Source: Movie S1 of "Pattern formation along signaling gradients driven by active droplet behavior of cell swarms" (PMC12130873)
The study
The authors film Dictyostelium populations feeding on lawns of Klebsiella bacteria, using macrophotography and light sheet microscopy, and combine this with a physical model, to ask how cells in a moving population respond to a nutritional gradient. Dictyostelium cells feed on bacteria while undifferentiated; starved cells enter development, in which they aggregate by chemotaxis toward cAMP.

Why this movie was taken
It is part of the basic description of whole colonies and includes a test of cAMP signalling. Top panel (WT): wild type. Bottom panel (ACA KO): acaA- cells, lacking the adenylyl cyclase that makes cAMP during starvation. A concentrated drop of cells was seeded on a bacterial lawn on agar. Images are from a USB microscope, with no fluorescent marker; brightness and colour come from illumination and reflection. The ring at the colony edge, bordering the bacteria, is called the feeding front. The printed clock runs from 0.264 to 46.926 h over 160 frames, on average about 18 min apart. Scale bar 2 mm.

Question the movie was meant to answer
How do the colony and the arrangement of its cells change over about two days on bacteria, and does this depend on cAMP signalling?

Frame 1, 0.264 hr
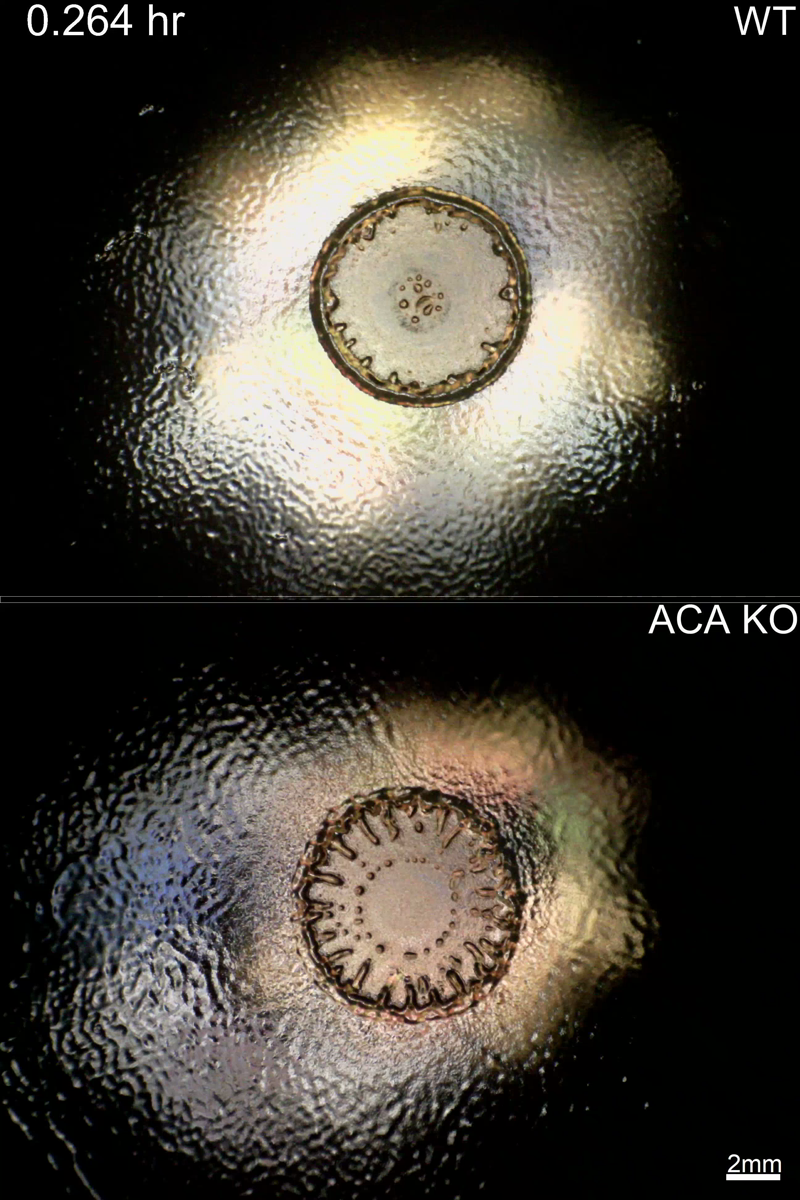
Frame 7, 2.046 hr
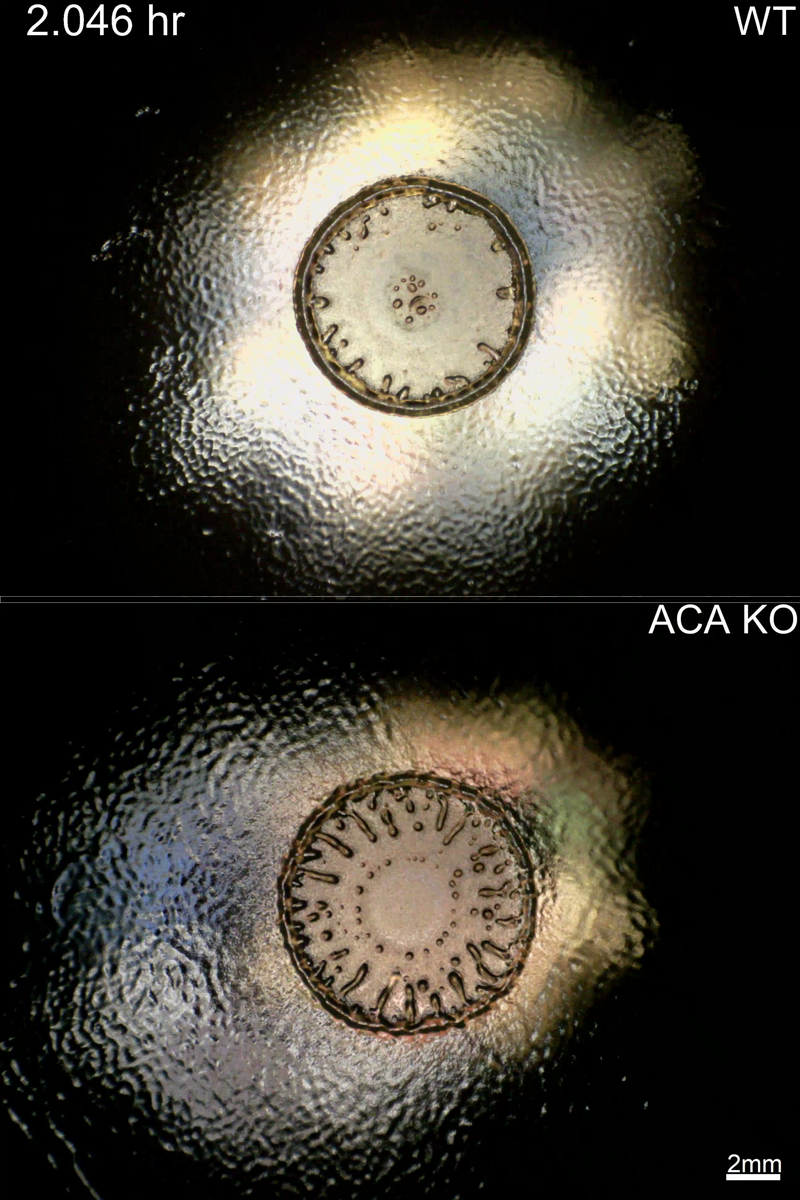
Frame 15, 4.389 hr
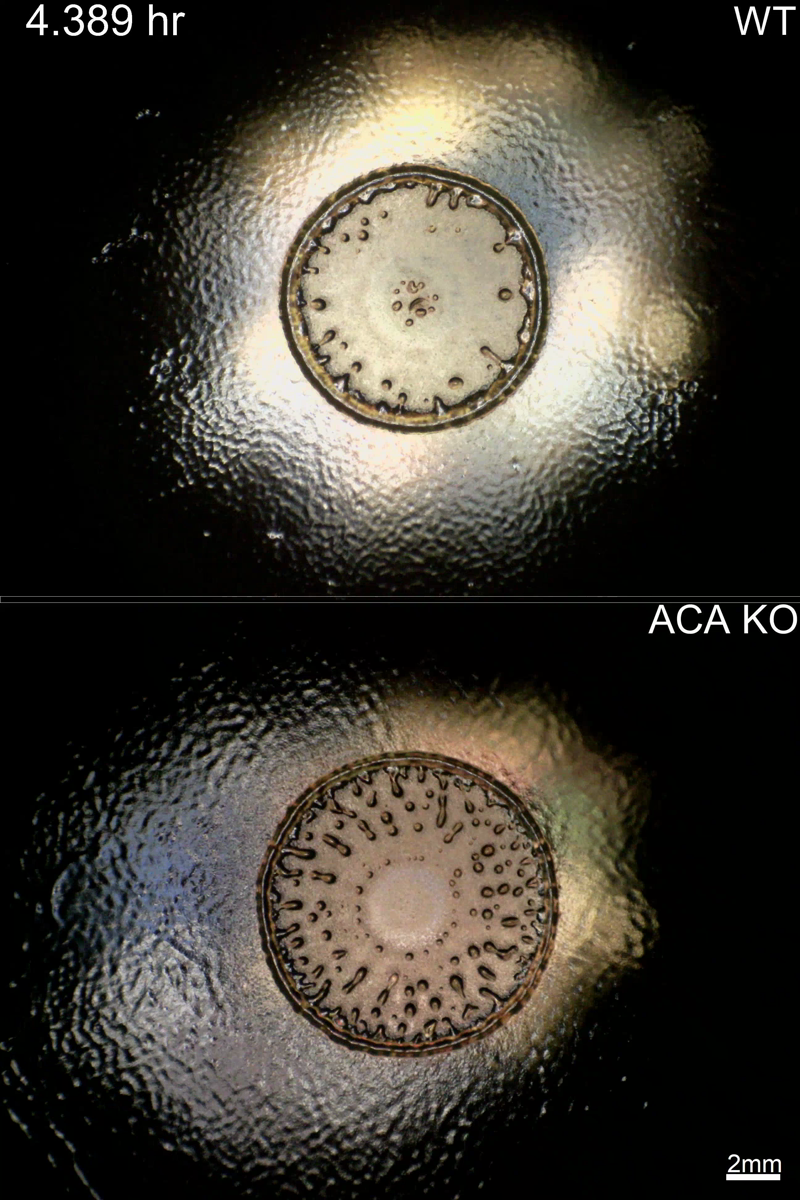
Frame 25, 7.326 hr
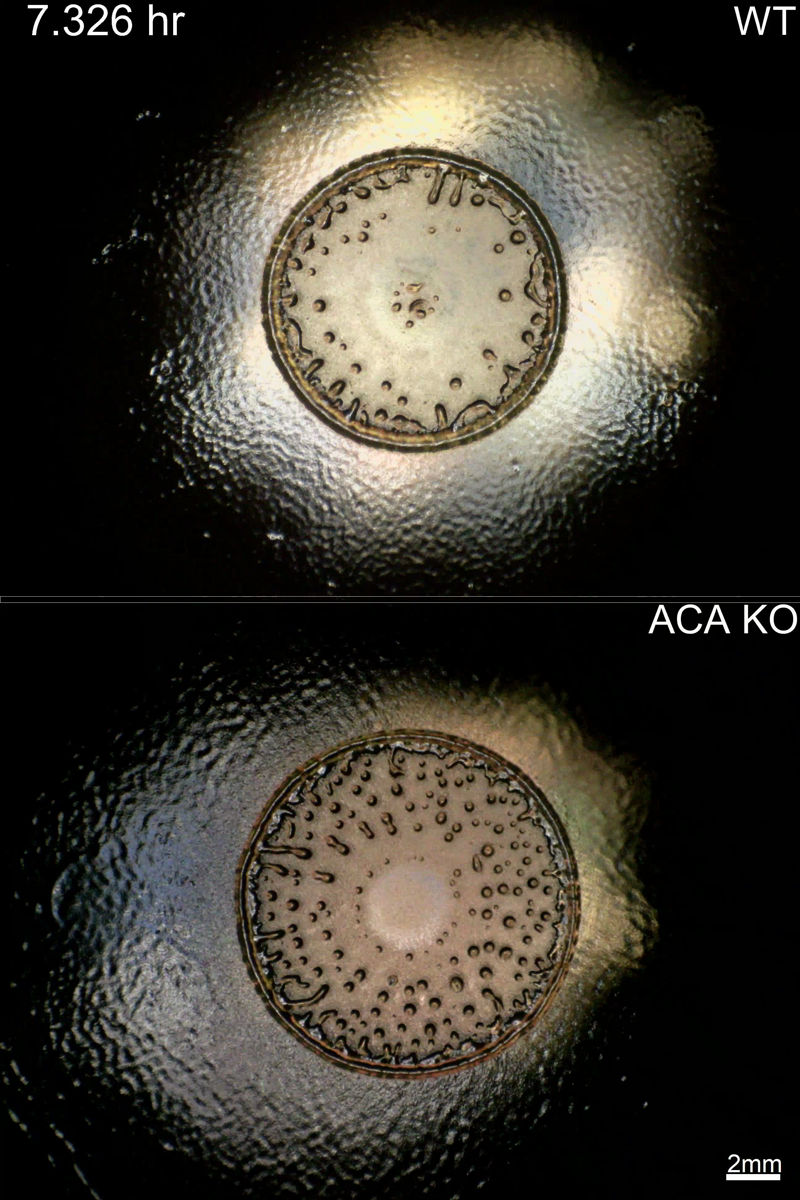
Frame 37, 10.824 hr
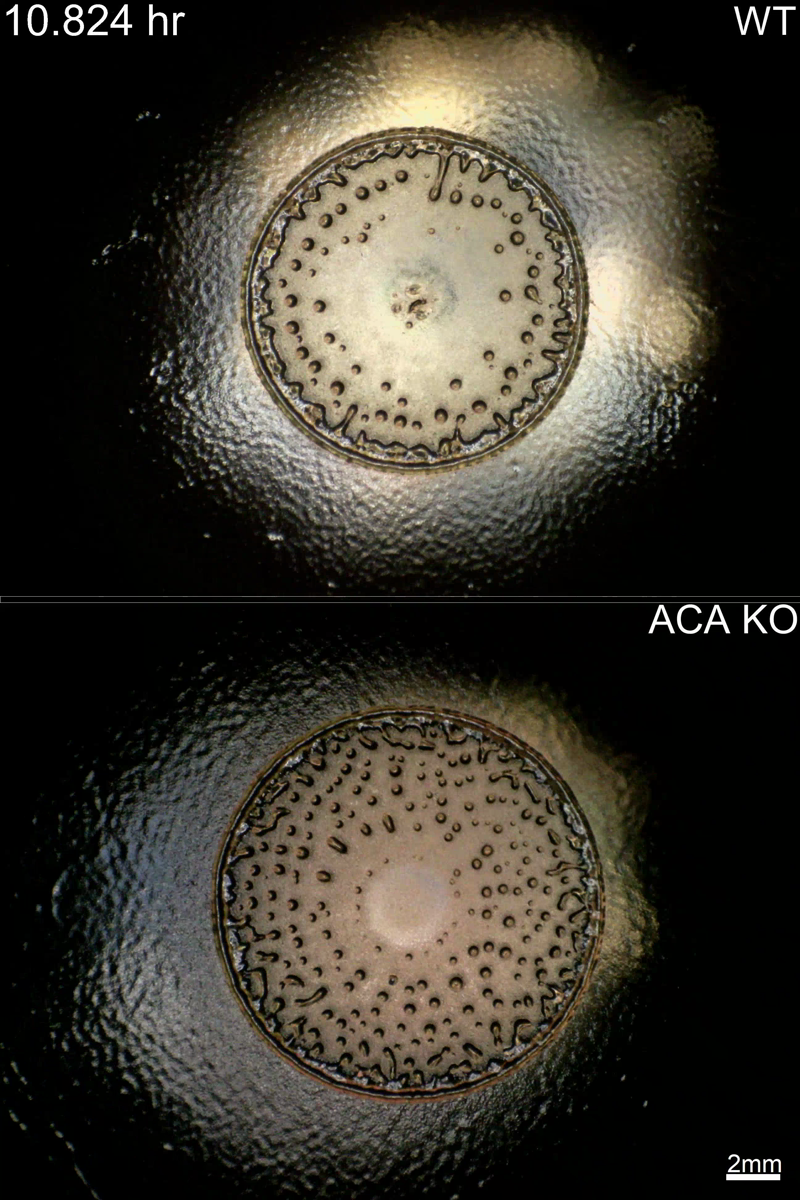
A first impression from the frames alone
Fed cells form a cohesive band that sheds rounded, stationary clumps without ACA. Frames: in both colonies the dense band at the food edge leaves fingers, rods and arcs that shorten and round into mounds where they lie, hours before any wild-type streaming. The mounds do not drift toward each other. Known: clumping in Dictyostelium is usually read as cAMP aggregation after starvation. Inference: cells in or just behind the food act as a cohesive material with an effective surface tension, so the pattern arises from migration, growth and cohesion rather than relay.

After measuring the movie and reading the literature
Feeding amoeba colonies shed drop-like clumps without ACA
As amoebae eat outward through a bacterial lawn, the crowded ring at the food's edge leaves behind fingers of cells, most of which become rounder over hours where they lie, even in the one filmed colony lacking the enzyme ACA that makes the usual gathering signal; this is the central result of the paper the movie comes from.

The first reader saw correctly, and the explanation offered is the one the authors publish. What this movie cannot test comes first: there is no adhesion or motility mutant, no reporter of cAMP or development, and only one colony per genotype. Surface tension is therefore inferred.

In both colonies the crowded ring at the food edge leaves fingers, rods and arcs that become discs. Objects are elongated near the band and mostly round farther back: median aspect ratio falls from 2.57 to 1.25 in wild type and from 2.15 to 1.46 in acaA-. Followed individually, excess elongation halved in 27 of 32 wild-type and 55 of 76 mutant tracks, with median half-times of 2.9 and 3.5 h. Not all rounded fully: 11 and 29 stayed above 1.5, and 30 and 20 further tracks could not be scored. My first, shorter times used only tracks that ended round, and are withdrawn.

Clumps stay where they are left. Over 5.9 h, 164 of 181 wild-type and 254 of 277 mutant clumps moved under 100 um, while the front moved more than a millimetre. Neighbours rarely approached; the mutant's mean spacing shrank about 1%, below a pixel. An injected drift was recovered. Wild-type streaming appears only from about 13.8 h, in the inner ground; the mutant colony shows none.

Four of four other movies show shedding and rounding, but none is labelled as the mutant.

The best explanation is a growing, cohesive, fluid-like swarm whose rear loses the food gradient, stalls and pinches off. The paper supports this with rear stalling under gradient reversal, dome-shaped clumps of constant contact angle and a predicted vortex flow. Relay aggregation is disfavoured, although acaA- does not remove every adenylyl cyclase.

All this is the paper's headline: its text states the pinching, the rounding, the unchanged shedding in acaA- and the implied surface tension, and Figures 1 and S1 show it. The nearest other work I opened finds adhesion-dependent, oxygen-limited domains in submerged Dictyostelium.

What is left is small: numbers for stillness and rounding time. Rounding takes hours, whereas a crude estimate from the paper's fitted parameters gives about a quarter of an hour. That scaling is rough, and I rate it lightly. The finding is real and already published.

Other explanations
1. cAMP-relay aggregation. Against: shedding in acaA-; only 4 of 353 neighbour tests, pooled, approach by >100 um; WT streaming starts later, in the inner ground. For: residual cyclases are not excluded and KO mean spacing shrinks about 1%. 0.03.
2. Oxygen-limited microphase separation (PMC9925768). For: same species, adhesion-dependent domains in nutritive medium. Against: submerged, mobile and reversible domains; these are nearly stationary and cut from a moving front. Oxygen was not measured here. 0.05 as main cause.
3. Rounding by contraction, pinning or cell loss with little surface tension. For: projected area falls about 45-60% in three rods and rounding takes hours. Against: near-identical contact angles in five clumps and pinching of rods into round pieces. Height is unknown in this movie. 0.06.
4. Clumps mark leftover bacteria or an uneven lawn. Against: nuclei-filled clumps with little bacterial signal once detached. 0.01.
5. Optical or drift artefact. Against: drift at most 2 px, injected-drift control, four other movies. Under 0.01.

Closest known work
NEAREST, opened: PMC12130873 (source; text, five figures, Figs S1 and S3): same movie, observation, ACA test and explanation. Left as new: only my numbers for clump displacement and rounding half-time.
Passages opened: PMC9925768. Same: Dictyostelium in nutritive medium forms adhesive domains of about 100 um that dissociate when calcium-dependent adhesion is disabled. Differs: submerged, oxygen-limited, mobile and reversible, no bacterial front.
Passages opened: PMC3316131: aca- cells and CAP; the searched terms gave no feeding-front clumps.
Not opened, abstract only: PMC8378850: hypoxia makes a dense outward ring at constant speed; the extract mentions no clump shedding.

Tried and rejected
Radial kymograph with wrong colony centres, redone. First segmentation found no clumps and a slow filter returned nothing; replaced by one checked by eye. Half-relaxation of 2.35 h (n=21) and 2.05 h (n=47) in a check is withdrawn: it selected tracks that ended round; a check replaces it. Looser elongated-track count in a check (WT 70 of 104, KO 101 of 155 reached AR <1.5) included splits and merges. Tracks kept over 11.7 h (WT 18 of 46 and 62 of 117; KO 93 of 125 and 180 of 219) agree with persistent KO clumps, but streams and light also break tracks, so not used as lifetimes. WT-KO differences in speed, size and residual elongation not interpreted: one colony each, different light, half-moon outlines in KO. Area loss not read as cell loss, since height is unknown.

